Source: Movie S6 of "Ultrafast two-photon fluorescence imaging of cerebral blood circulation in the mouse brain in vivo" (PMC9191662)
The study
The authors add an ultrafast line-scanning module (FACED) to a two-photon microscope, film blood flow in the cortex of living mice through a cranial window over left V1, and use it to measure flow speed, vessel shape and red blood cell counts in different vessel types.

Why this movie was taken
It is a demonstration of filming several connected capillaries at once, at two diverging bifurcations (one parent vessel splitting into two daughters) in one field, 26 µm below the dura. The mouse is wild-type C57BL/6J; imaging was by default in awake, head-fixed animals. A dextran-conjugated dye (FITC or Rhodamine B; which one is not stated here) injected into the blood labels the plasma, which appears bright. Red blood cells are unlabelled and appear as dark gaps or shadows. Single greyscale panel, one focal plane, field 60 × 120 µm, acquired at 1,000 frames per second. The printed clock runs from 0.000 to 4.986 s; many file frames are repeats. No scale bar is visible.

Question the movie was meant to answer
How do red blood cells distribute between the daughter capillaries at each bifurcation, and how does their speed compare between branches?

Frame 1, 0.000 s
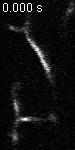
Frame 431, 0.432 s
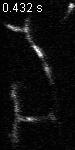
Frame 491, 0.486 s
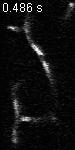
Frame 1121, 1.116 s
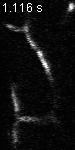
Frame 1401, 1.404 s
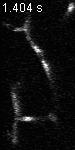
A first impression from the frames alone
Blood leaves the side branch's tip in two directions, pointing to a hidden feeder that supplies both bifurcations in parallel. Seen in the frames: a plasma patch recurs at the tip beyond a dim stretch, and a faint trace often links it to the long capillary (for example 0.144, 1.413, 1.710, 4.563 s). Gaps in the side branch move toward the T, while gaps in the long capillary move away from the tip. In the notes, tip brightness leads the side branch by about 9 ms and the middle of the long capillary by about 27 ms. Over paths of roughly 20 and 50 µm these delays imply about 2 mm/s, close to the tracked cell speeds, although 9 ms sampling is coarse. Inference: a rising or descending vessel feeds a third, mostly out-of-focus diverging branch point there.

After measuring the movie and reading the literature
Two capillaries carry blood away from one spot
In one film of mouse brain capillaries, patterns of cells and plasma seen at a dim spot turn up moments later in two different branches, but the film cannot say whether one hidden vessel feeds both or two vessels overlap there.

What cannot be tested comes first: there is no z-stack, and the movie is available only at 9 ms steps. Whether one lumen feeds both branches is therefore not shown.

What is seen holds up. A dim plasma patch lies at the end of the side branch, a faint trace links it to the long capillary, and a short tail leaves it to the lower right. Patterns of plasma and gaps seen at the patch turn up later in both vessels. Toward the long capillary they move 19, 37 and 54 pixels in one, two and three frames, alike in both halves of the movie; toward the T about 20 pixels in one frame. Of 83 dark patch frames, 26 were followed by dark in the side branch and 20 by dark in the long capillary, against about 12.5 expected for each. Both links are positive in five of five fifths of the movie, and each survives when fitted together. Drift and flicker do not explain this, and the same method comes near the printed speeds in Movie S2.

The single hidden feeder is an inference. Maps of where each signal comes from show tracks that cross in the patch. The tail correlates with the side branch but not with the long capillary, though a signal of the expected size would often have been detected. This argues against the tail being a parent of both. It is weakened by my own event count: dark frames in the tail did not predict the side branch (14 of 82, chance 12.2), and those for the long capillary fell below chance (6 of 82), which is unexplained. A parent arriving out of plane also remains possible. I rate one parent and two overlapping inflows about equal, 45% each.

Fig. 4A of the source already shows the structures and both flow directions, but the passages read say nothing about what feeds the two parents. Successive capillary branching is ordinary, so interest is modest.

A by-product may matter more for reuse. The movie gives 1.6-2.1 mm/s where Fig. 4C prints 7.2-7.4. The paper's cell flux with the movie's gap density gives 1.7 mm/s, and the delay between lines in Fig. 4B, read by eye, fits the slower value. The cause is unknown; speed ratios would survive a common factor.

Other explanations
Two overlapping inflows (about 45%). For: future-signal maps cross, the long track from lower left and the side track from the tail; tail side-minus-long difference 95% CI 0.075-0.245; injected long signals of r 0.105-0.15 detected in 74-97% of trials. Against: in the event test the tail's dark frames did not predict the side branch (14 of 82, 12.2 expected, p 0.32), so the tail link rests on weak correlation alone; dark long-capillary frames followed only 6 of 82, fewer than chance, which I cannot explain; expected r is an estimate; long-signal offsets in the patch are broad.
Tail as outlet (up to 10%): best offsets run tail, lower right, centre, upper left as for inflow, but the 6 px step is below the time resolution, and a direct tail-to-patch lag showed nothing.
Flicker, drift or compression (under 2%): no correlation of patch with background or corner vessel, directional lags, drift at most 0.2 px.
Aliasing (under 5%): 19, 37, 54 px over three lags; S2 control. Side-branch cells are gone by two frames, so that speed rests on one lag.

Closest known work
Nearest: PMC9191662 (opened, the source): same field, directions and fluxes in Fig. 4. Left as new: the lag evidence that patterns at one out-of-focus spot go on into both studied parents, and the speed mismatch.
PMC6750893 (opened, passages): velocities at 70 mouse cortical capillary bifurcations plus simulated networks; same kind of anatomy; daughters were measured consecutively, not traced back to a common node.
PMC10156610 (opened, word search found no match): another kilohertz two-photon microscope.
PMC10385109 and PMC5114676 (not opened, abstracts only): red-cell partition in branched microchannels in vitro.

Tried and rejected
Full-rate lags: frames not decoded, S6 cannot be reopened. ROI-average patch to mid-vessel lag: at the null limit. Tail-to-patch and patch-to-dim-stretch lags: nothing. Tail event test: side branch 14 of 82, not significant; long 6 of 82, below chance. Slow co-variation (br-mid r 0.67 at 396 ms): too few independent samples, patch not matching. Mutual exclusion of cells between branches: z -0.9, test weak, daughters 5/6 gave no usable calibration.

